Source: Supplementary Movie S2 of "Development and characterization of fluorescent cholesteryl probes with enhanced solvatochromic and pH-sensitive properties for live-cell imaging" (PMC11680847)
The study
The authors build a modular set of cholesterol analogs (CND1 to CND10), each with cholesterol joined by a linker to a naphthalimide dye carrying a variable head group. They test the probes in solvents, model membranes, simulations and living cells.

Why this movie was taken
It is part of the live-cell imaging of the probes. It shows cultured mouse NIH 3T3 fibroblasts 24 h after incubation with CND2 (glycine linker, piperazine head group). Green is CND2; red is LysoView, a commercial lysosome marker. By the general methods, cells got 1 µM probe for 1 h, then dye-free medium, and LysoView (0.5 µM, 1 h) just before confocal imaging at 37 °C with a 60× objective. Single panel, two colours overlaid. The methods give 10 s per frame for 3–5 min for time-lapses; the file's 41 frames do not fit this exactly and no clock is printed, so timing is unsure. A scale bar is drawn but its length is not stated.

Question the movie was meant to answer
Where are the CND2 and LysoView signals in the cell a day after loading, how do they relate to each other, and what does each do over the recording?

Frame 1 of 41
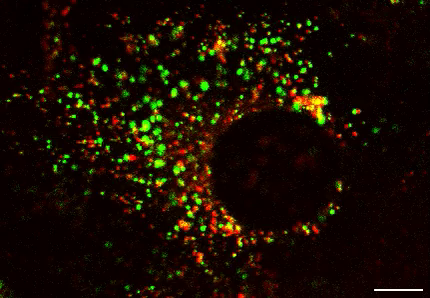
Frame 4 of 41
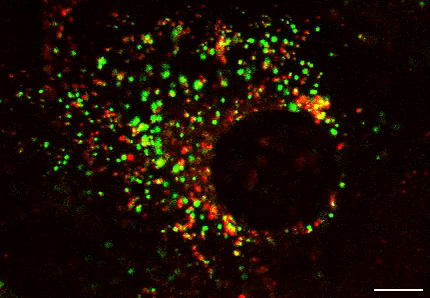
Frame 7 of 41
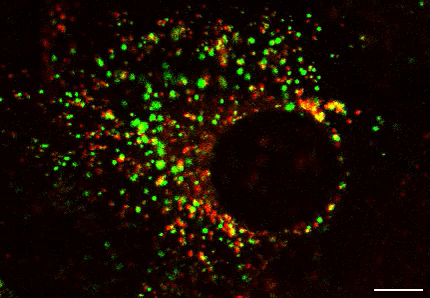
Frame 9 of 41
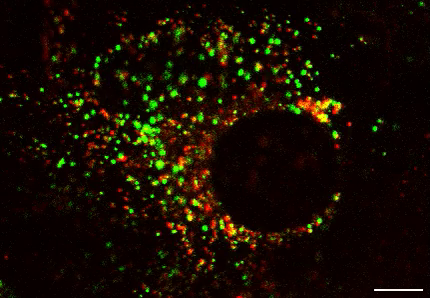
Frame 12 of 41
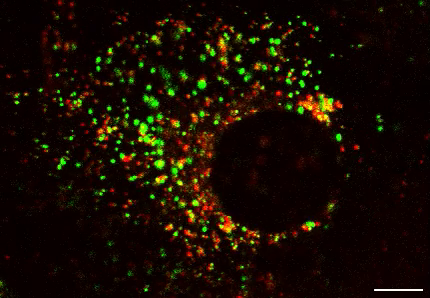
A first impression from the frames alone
Several large CND2-rich bodies, not only the largest, appear to lose a weak LysoView component while staying full of CND2. Seen: the largest body and the main clump bodies look slightly mixed in about frames 1-14 and nearly pure CND2 in the last third, although organelles with strong LysoView remain nearby. The notes report this loss only for the largest body. Inference: a shared loss could mean that weakly acidic endolysosomes are de-acidifying or leaking LysoView. It could also mean that the weak signal was CND2 spillover or energy transfer. CND2 is saturated in these bodies, so a hidden CND2 decline could show up only as falling spillover. The explanations give opposite organelle identities.

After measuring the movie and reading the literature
Red fading in green-filled bodies accompanies focus shift
Six of the eight brightest bodies filled with a green cholesterol probe lose more than half of a weak red lysosome-dye signal, but the loss in the two bodies timed comes as the image plane appears to shift across the cell and the green is too saturated to show its own loss, so no change in the bodies themselves is established.

The first reader saw several large CND2-rich bodies lose a weak LysoView component. The pixels confirm it for most of the large ones: of the eight brightest CND2 tracks, six end at 0.46 or less of their starting red, one keeps 0.82 and one rises. The largest falls from core red 148 to 80 over a background near 30, while its green stays clipped near 250. It is not general: of 42 CND2 tracks, 17 fall below 0.7 and 17 keep 0.85 or more. All this is one cell.

The cause cannot be tested properly here. There is no unclipped data, z-stack, single-dye control or pH probe. The best same-place comparison leans against pure defocus: only 2 of 10 nearby CND2-poor LysoView puncta fall as far as the largest body, although their median is also down to about 0.6.

Still, a shift of the image plane or cell shape is the leading explanation, about 60%. The red step at frames 17-18 in the two named bodies coincides with a loss of fine detail in both colours in the upper cell at frames 19-20 and a fall in background red. Sharpness changes as a gradient, halving at upper left, falling modestly near the bodies and mostly rising at lower left. Across 42 tracks red loss goes with green loss (Spearman 0.55), though 9 of 29 tracks that keep their green lose red. Fits to the unclipped flanks suggest the true green peak also fell, to 0.59 and 0.37, but the fit depends on body shape, was weak on real spots, and integrated green fell only to 0.92-0.94.

A residue remains. Red per fitted green falls to 0.70 in the largest body and 0.74 in the clump body, the second within error. The early extra red is a compact core, so a lysosome leaving the plane, falling spillover or a true loss of LysoView could each contribute. Spillover alone is unlikely because red per fitted green varies several-fold between bodies. Bleaching alone does not fit the flat local red of CND2-poor pixels, a result that is also awkward for defocus unless puncta exchange through the plane.

The paper captions the movie as moving puncta and plots only 1 h and 24 h co-localisation; its supplementary figures were unavailable. Neither de-acidification nor organelle identity can be read from this movie. What is left is a caution about hue changes in saturated overlays.

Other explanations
Contributions can add, so likelihoods overlap.
1. Small LysoView lysosome above or below the body moving out of plane, about 25%. For: extra early red is narrower than the body. Against: nearly concentric, offset below about 0.5 px through frame 14; it would need to happen in several bodies.
2. Falling CND2 spillover from a hidden CND2 decline, about 20%. For: late residual red fills the body as a flat disc; fitted green falls. Against: red per fitted green spans about 0.04-0.18 early, so a fixed coefficient cannot make most early red; filters are 405/510 nm versus 640 nm/710 long-pass. No CND2-only control.
3. Body-specific LysoView loss (de-acidification, leak), about 12%. For: brightest CND2 bodies fall further than 8 of 10 local LysoView puncta; residual ratio 0.70. Against: clump interval includes 1; step shared with upper cell and background. CND2 dims about 3-fold from pH 5 to 7 in micelles, but clipping hides that test.
4. LysoView bleaching as main cause, about 10%. For: background red falls everywhere measured, 15.2 -> 10.0 nucleus and 14.9 -> 9.8 right; red-puncta tracks median 0.92. Against: red of CND2-poor pixels near the bodies is flat (95th percentile 105/104/104) and the change is a step and graded. That same flatness also argues against simple loss of focus for red there, unless puncta exchange through the plane.
5. Compression/chroma blur, under 5%: affects small bodies (ringed red), not a persistent step in large ones.

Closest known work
Nearest: PMC11680847 (source, opened): same probe, cell type and dye; static co-localisation at 1 and 24 h. Left over: the minute-scale fading in individual bodies, which I do not claim as biology.
PMC12445076 (opened, passages): same group, CND15-19 with LysoView 650, same imaging; 1 h and 24 h co-localisation only in the passages read; brightness of the piperazine probe CND19 ascribed to lysosomal pH.
PMC7254985 (opened, passages): LysoTracker Red bleached completely and Green to 18% after 80 s at full laser power; notes LysoTrackers leave lysosomes when pH changes. Same caution, different dyes, no saturation or focus issue.
PMC12570321 (opened, passages): bleaching limits of lysosomal pH sensors; background only.

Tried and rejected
Repeated or spliced frames: none (frame differences 7.2-8.3). Lateral drift: under 1 px in sampled frames to frame 31; about 2-3 px at frame 41. General loss from all CND2 puncta: rejected, 17 of 42 tracks keep 0.85 or more and binned spots below the brightest class change little or inconsistently. Fixed spillover as sole cause: rejected. Bleaching as sole cause: rejected. Purely matched fall with local LysoView puncta: not supported, only 2 of 10 fall as far. First fitting script gave no output and was rewritten. My earlier draft described the right-hand background as outside the cell; the cell edge was not established, so I withdraw that wording.

